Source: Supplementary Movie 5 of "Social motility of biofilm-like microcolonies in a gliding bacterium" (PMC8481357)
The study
The authors culture F. johnsoniae, a rod-shaped soil bacterium without flagella or pili whose single cells move by gliding, in small drops of medium under fluorinated oil on glass. They film the drops over many hours and compare wild type with mutants, and drops with and without CCCP, a drug that dissipates the proton motive force and is known to stop single-cell gliding.

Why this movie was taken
It is the wild-type drop without CCCP, the reference for a separate movie of wild type with the drug (added at 12 h, filmed 15-22 h). Whether both movies show the same drop is not stated. Bright field, no stain or fluorescent marker; one panel showing a whole drop, about 2 mm across, at 6x. The drop was inoculated at 0 h with 2 µl at 10^7 CFU/ml, kept at room temperature, and filmed from 6 to 12 h, one frame every 5 min. No clock or scale bar is visible in the first and last frames.

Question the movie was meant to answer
Without the drug, what changes, if any, occur in the appearance and distribution of wild-type cells across the drop between 6 and 12 h?

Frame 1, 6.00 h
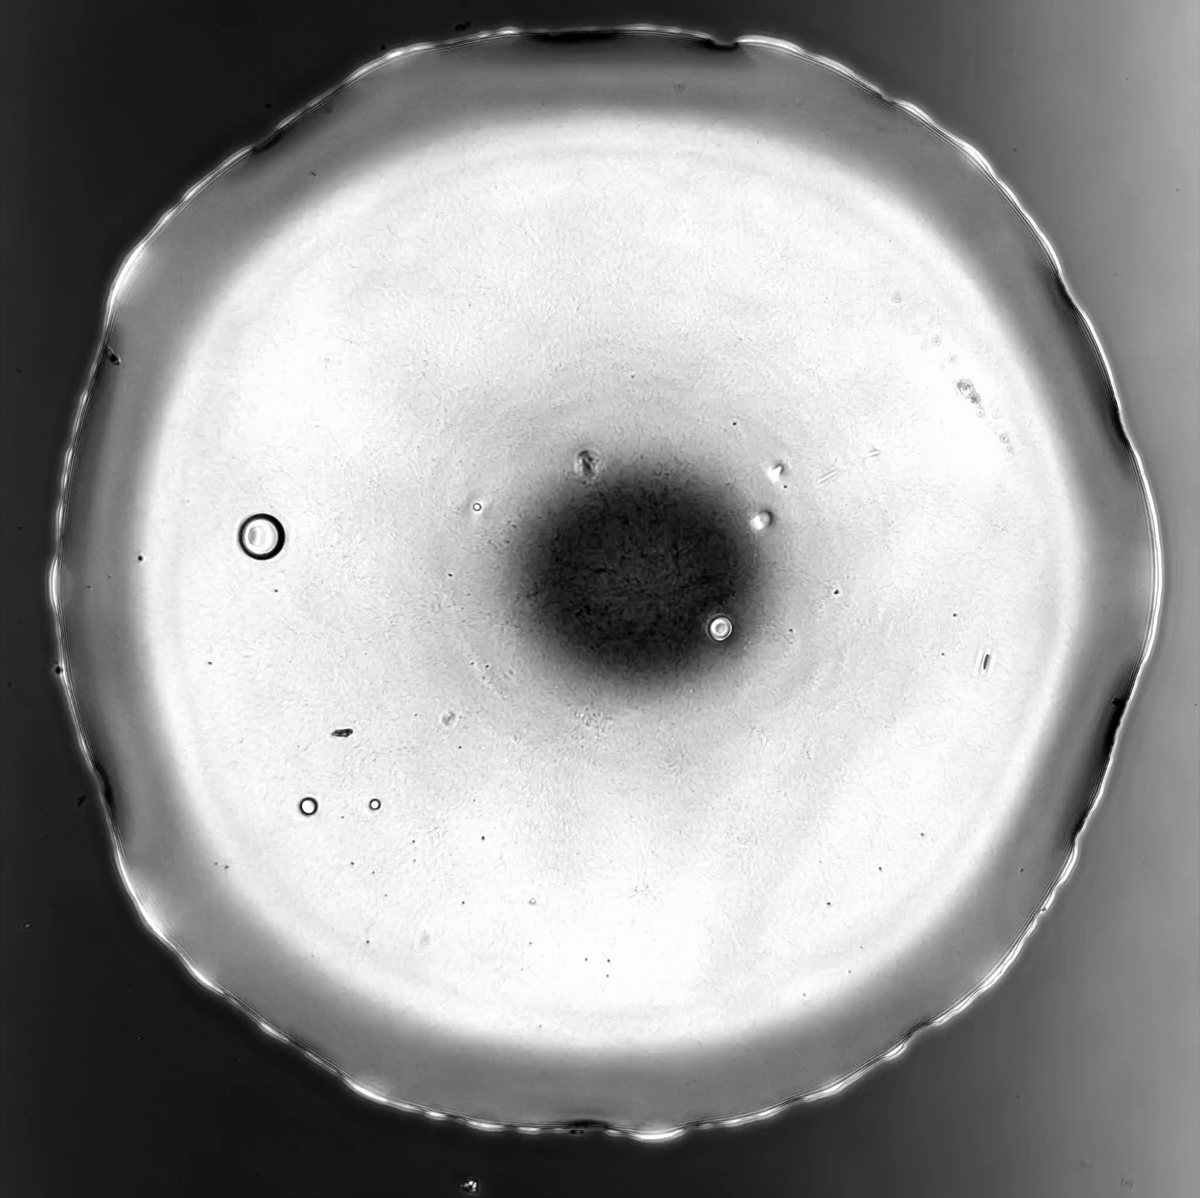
Wild-type *Flavobacterium johnsoniae* is growing here as a closed population in a drop whose lower face is glass and whose upper face is oil. From other work, these rods glide because proton-driven GldL/GldM motors carry the adhesin SprB along a track around the cell. With no flagella, a cell needs something to grip (the glass, perhaps the oil interface, or a neighbour) and is carried passively when suspended. Fluorinated oils generally pass oxygen, so this aerobe can probably keep respiring and maintain the proton motive force that drives the motor. This drug-free drop tests whether the population stays spread out or reorganises as it grows, giving a baseline for the movie in which CCCP collapses that force.

At 6 h the roughly 20,000 inoculated cells have probably divided several times, and they appear mostly dispersed: a fine grain, consistent with single rods or small groups, extends across the drop. That grain continues through the dark centre, whose smooth, diffuse margin suggests shading by the curved drop more than a mass of cells, though some local enrichment cannot be excluded. A few larger bodies lie nearby; the sharply ringed ones are probably bubbles or oil droplets, while the irregular ones could be small clumps or debris. One frame cannot show whether cells are gliding.

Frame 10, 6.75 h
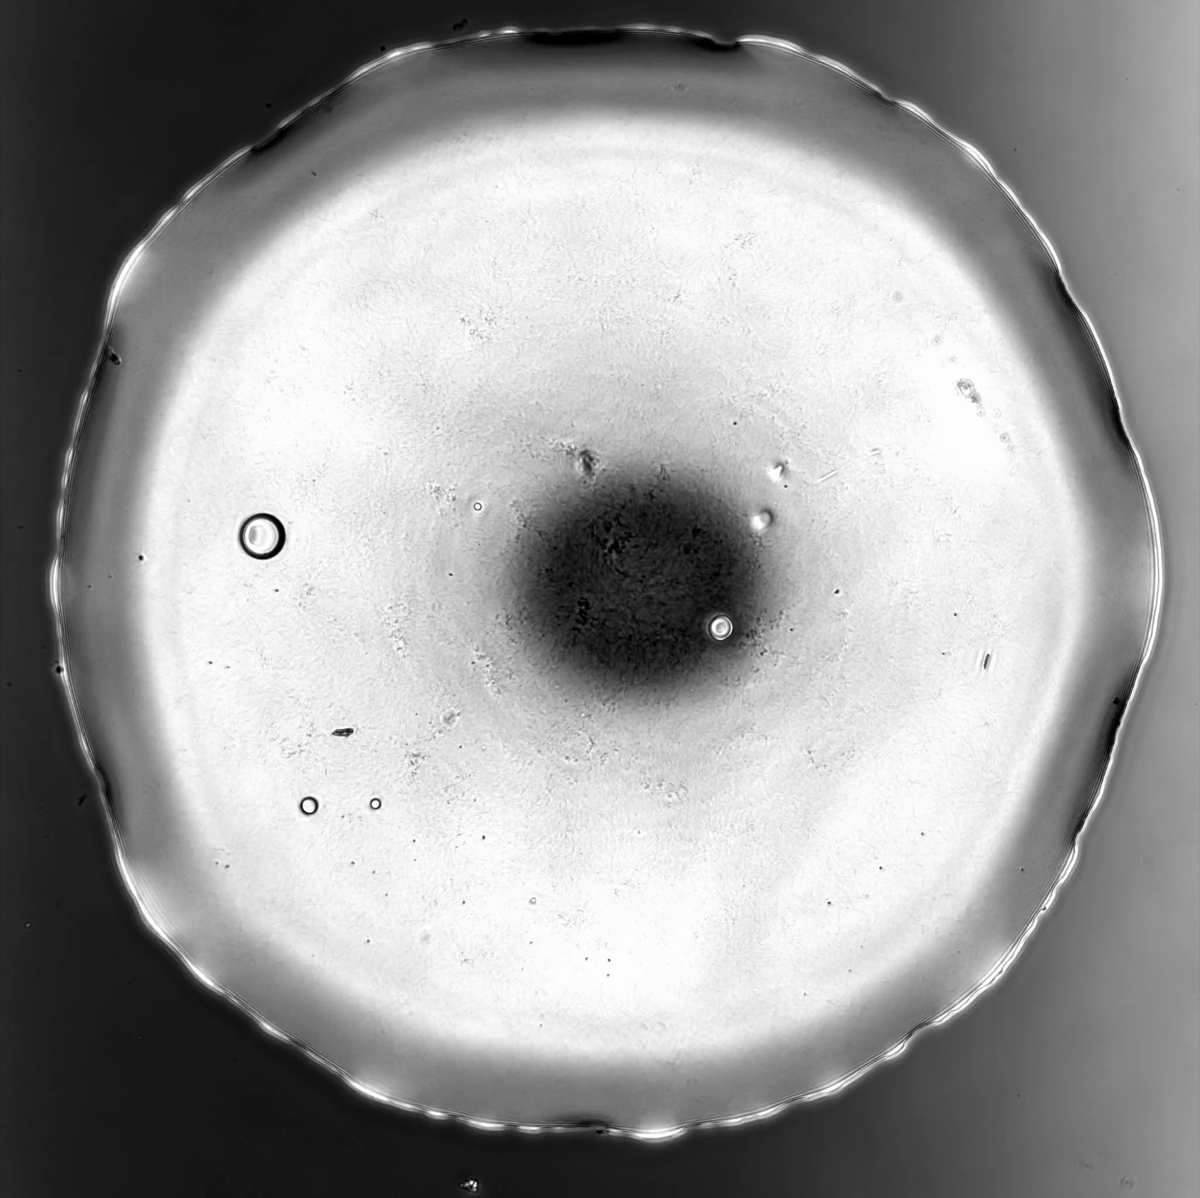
The wild-type population is starting to cluster. Small, loose, irregular groups, up to a few tens of micrometres across, now interrupt the fine grain of dispersed cells. They build up gradually, with only a few at first and many more after about 6.3 h, mostly in and around the centre, with others scattered farther out. Fixed specks stay sharp, so a focus shift is unlikely to explain them.

Forty-five minutes probably allows at most about one division, so growth alone is unlikely to produce so many groups unless microcolonies were already near the visible limit. More likely, rising density brings cells into contact and they stick, perhaps through surface adhesins, with gliding increasing encounters. Settling or slow flow in the drop could also gather them, and these frames cannot separate the causes. The groups' ragged, open outlines suggest loosely held cells. The broad central shadow barely changes while clumps appear within it, supporting the earlier reading that it is mainly optical.

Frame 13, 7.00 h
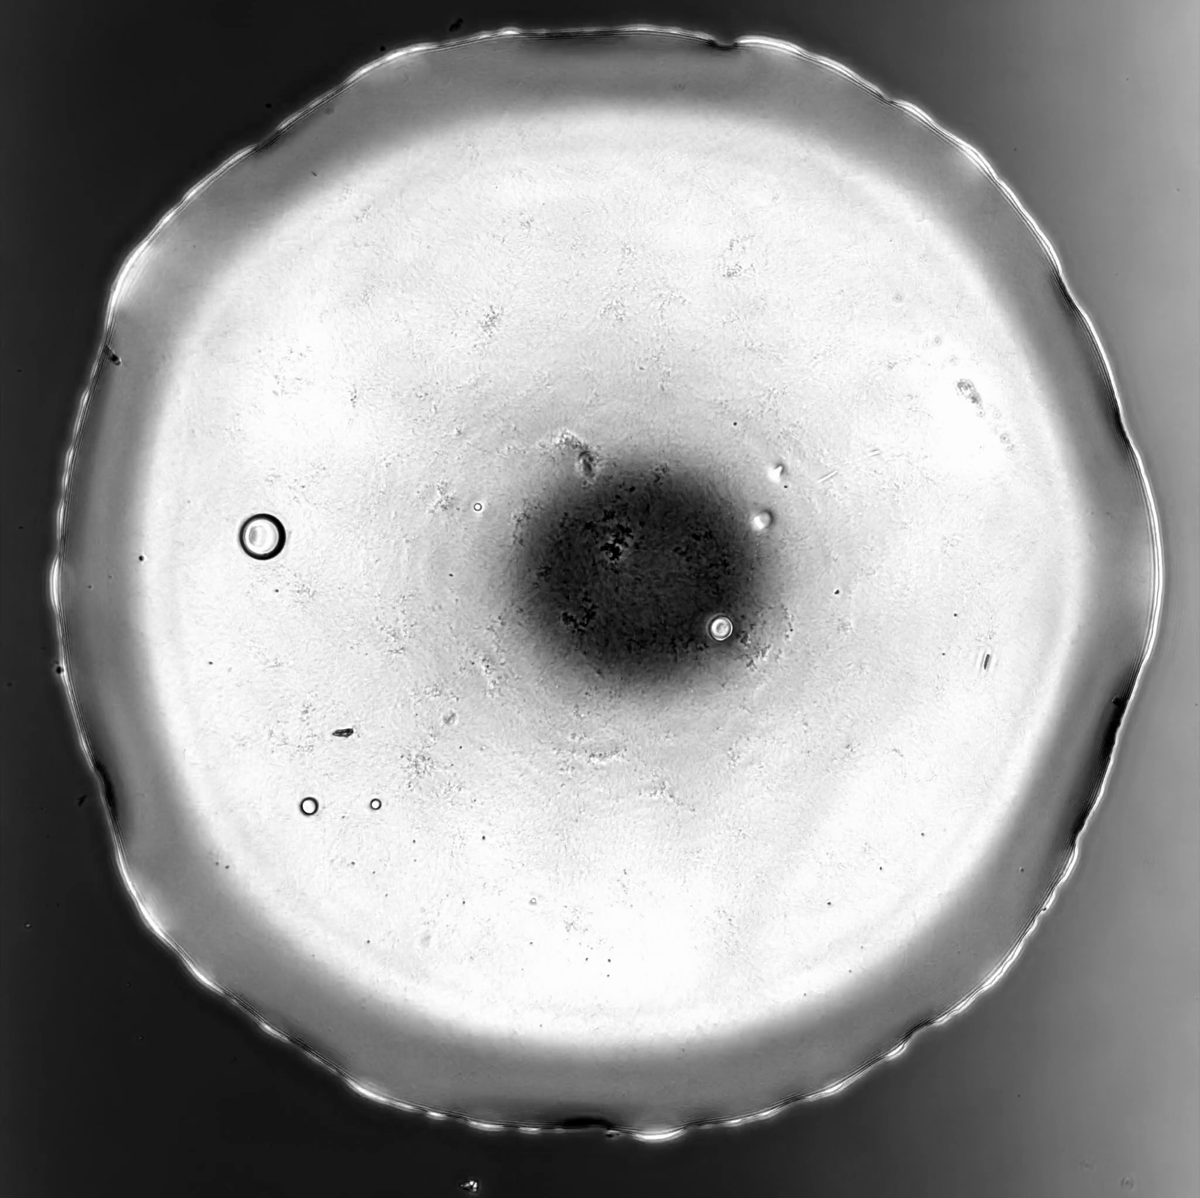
The wild-type cells keep gathering into groups, and those groups are still being remodelled. Ragged clusters become more conspicuous in and around the centre, and small ones now stand out farther toward the edge, while fine grain between them shows that many cells remain dispersed or in tiny groups. Many outlying clusters change outline so much within five minutes that they cannot be followed with confidence, whereas two central ones stay near the same place while changing shape.

This turnover is too quick to be mainly division, and it suggests weak, reversible contacts, with cells joining, leaving or sliding past neighbours. Gliding on the glass or on one another could drive it, probably through SprB, but single cells are not resolved. The persistent central clusters argue against one flow sweeping all groups along; local flow or passive sticking remains possible. Specks that stay put are probably attached to the glass, so they rule out stage drift but not movement of the liquid.

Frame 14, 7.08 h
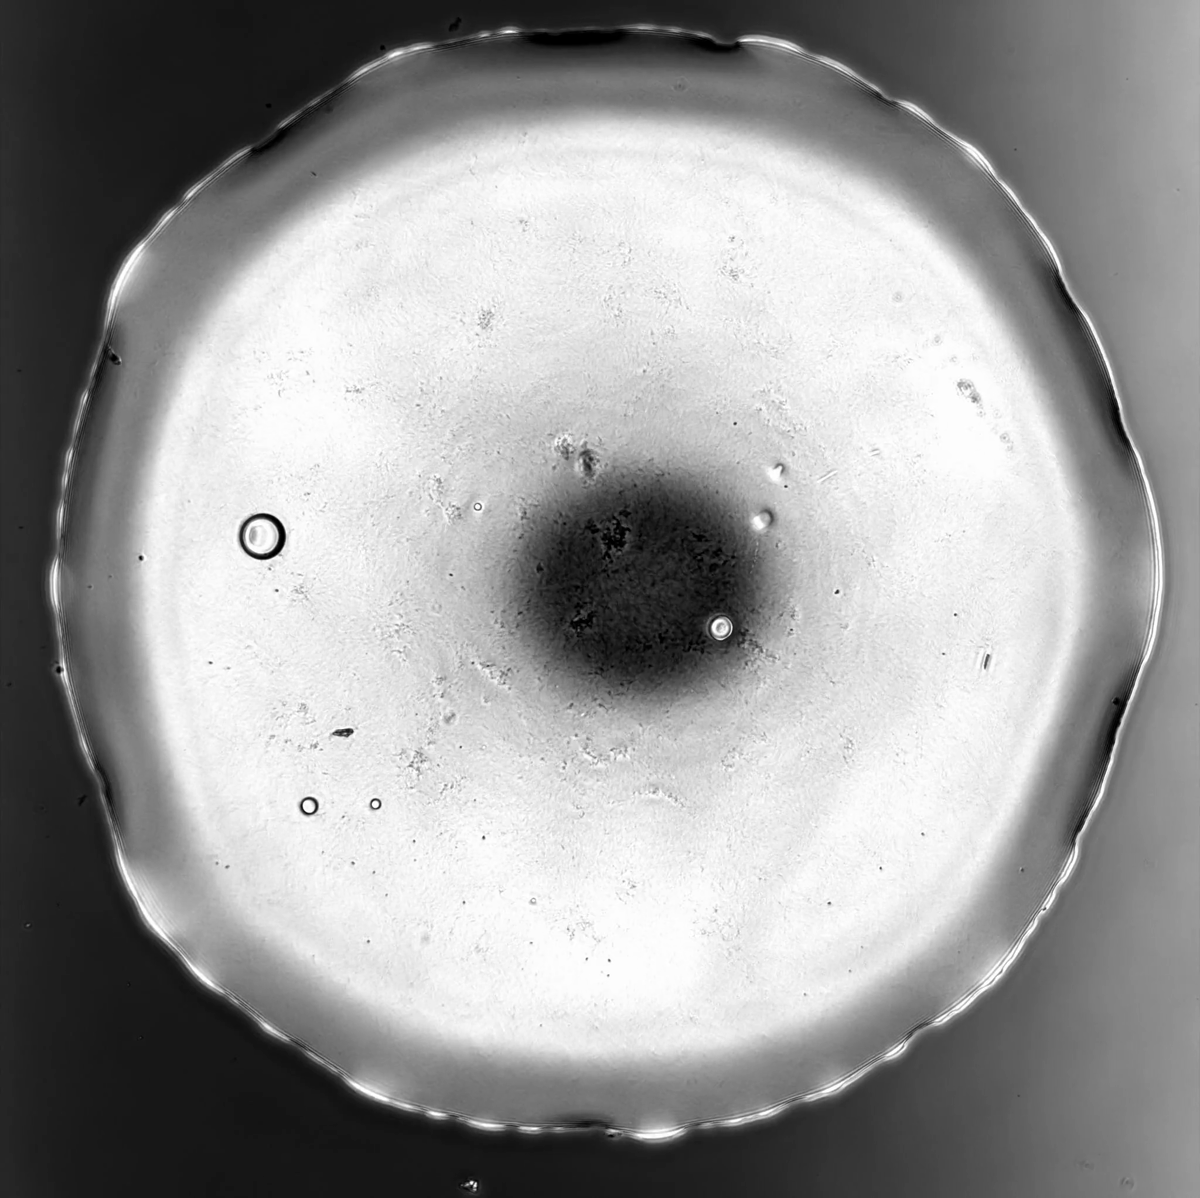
The *F. johnsoniae* cells are rearranging within clusters that mostly hold their positions. Several outlying groups can now be matched across five minutes, including two below the centre, one of which has drawn out into a thin arc. The upper central cluster looks more compact, while the one beside it keeps its place but changes outline. A loose group farther out toward the lower rim has become clearer. Fine grain persists between clusters, so many cells remain unclustered or in tiny groups.

Groups that stay in place while their edges change suggest that some cells anchor to the glass or to one another, while others join, leave or shift. Gliding probably contributes, but local flow and passive sticking remain possible. Aggregation is still modest, with no merging into one mass.

The central shadow and bright outer zone shift slightly together while clusters and attached specks stay put. This strengthens the reading that the shadow comes from the drop's shape or optics, not from migrating cells.

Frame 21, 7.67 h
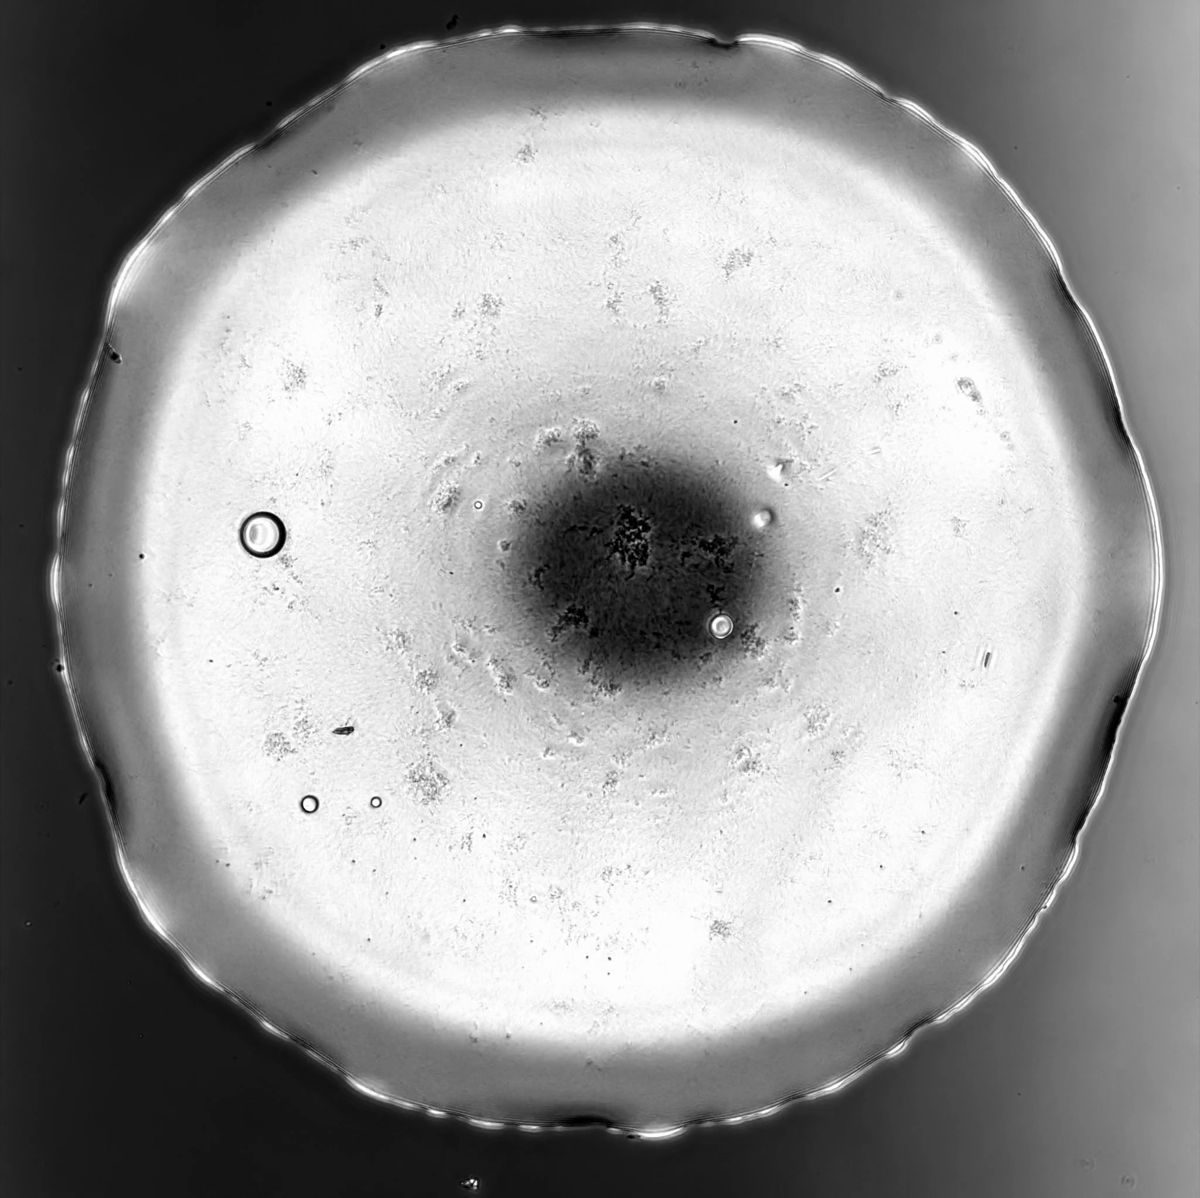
The wild-type cells are now aggregating across most of the drop, with many local clusters forming instead of one central mass. The clusters are larger, denser and more numerous than at 7.08 h, most clearly from about 7.5 h. The upper central one has grown into a branched body roughly 110 µm long and 70 µm wide, and new groups have appeared around the centre and well out toward the rim.

Division adds cells, but half an hour probably allows less than one doubling, so much of this gain must come from recruiting dispersed cells or merging small groups. Toward the lower rim, a loose group fluctuates, then tightens into a compact cluster within the last five minutes, which is far too fast for growth. Cells gliding over one another and adhering could pull it together, although local flow remains possible.

The open, branched outlines suggest that contacts are still loose. Fine grain between clusters shows that a reserve of unclustered cells or tiny groups remains.

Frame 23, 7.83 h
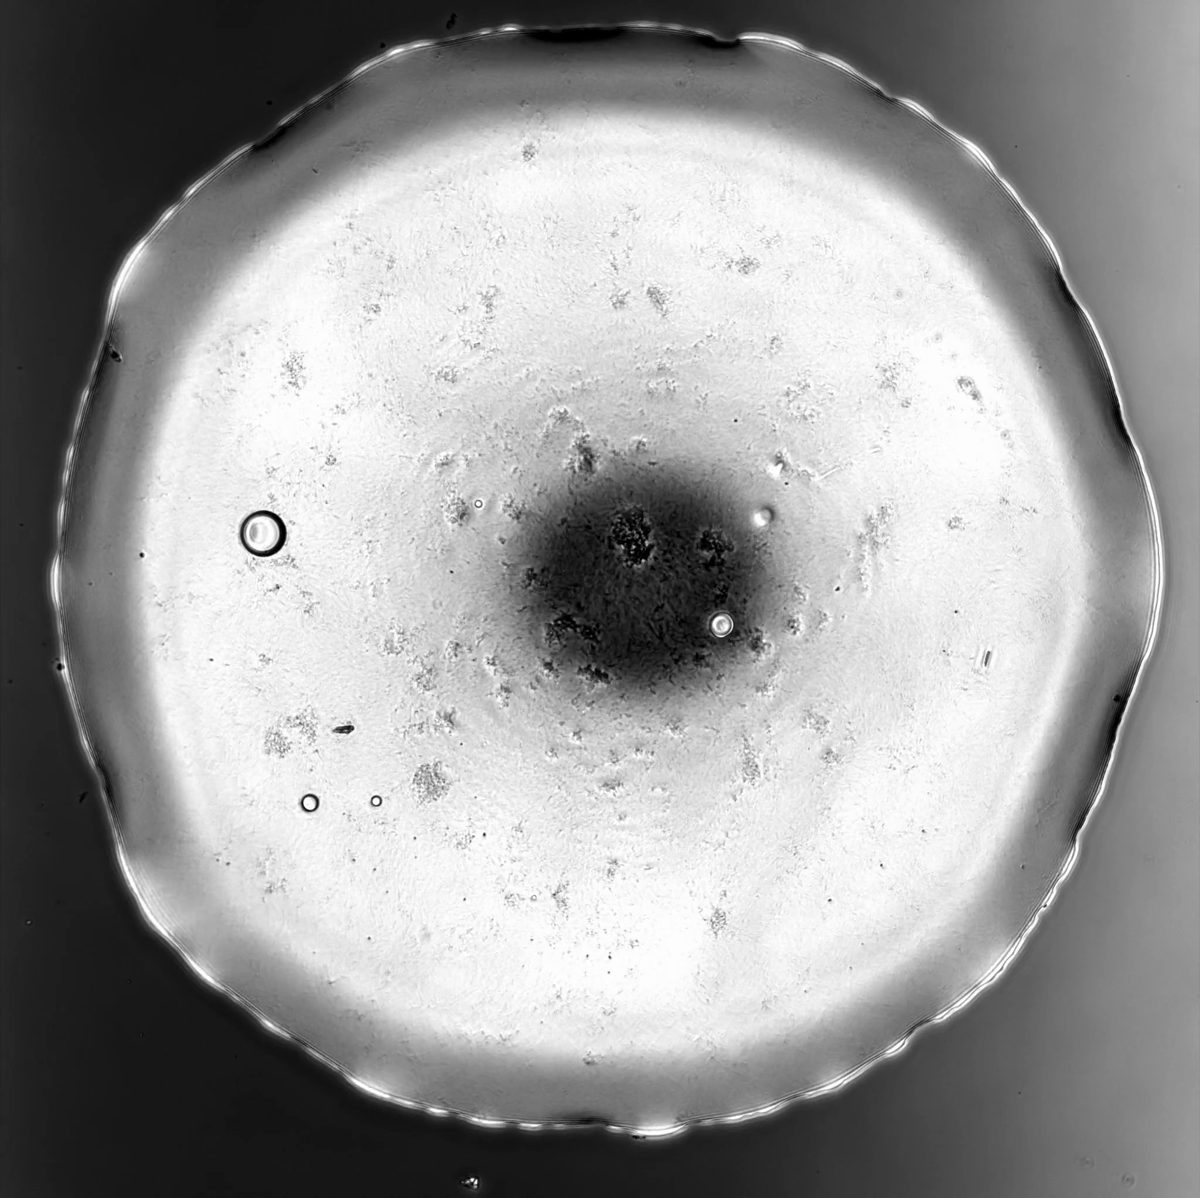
The wild-type clusters are gaining cells overall while single clusters are still being remodelled, some tightening as others loosen or stretch. Over ten minutes the part of the drop covered by dense clusters rises from about 1.8 to 2.2% (nearly 0.9% is fixed specks). The branched group beside the upper central cluster draws into a compact body, and the large cluster toward the lower left becomes denser and rounder. The upper central cluster shows an open gap at 7.75 h and is reshaped again by 7.83 h, yet stays in place.

The group toward the lower rim, which had just tightened, spreads by 7.75 h and is then narrower and elongated, so that tightening was reversible rather than a step to a stable aggregate. The group between it and the centre also lengthens.

Such opposite changes within minutes fit mobile cells held by weak contacts, probably gliding over neighbours and the glass. A single drop-wide flow would not easily explain them, but local shear could stretch some groups. Dispersed grain persists, and the clusters have not coalesced, so cohesion still seems too weak or too local to gather the population.

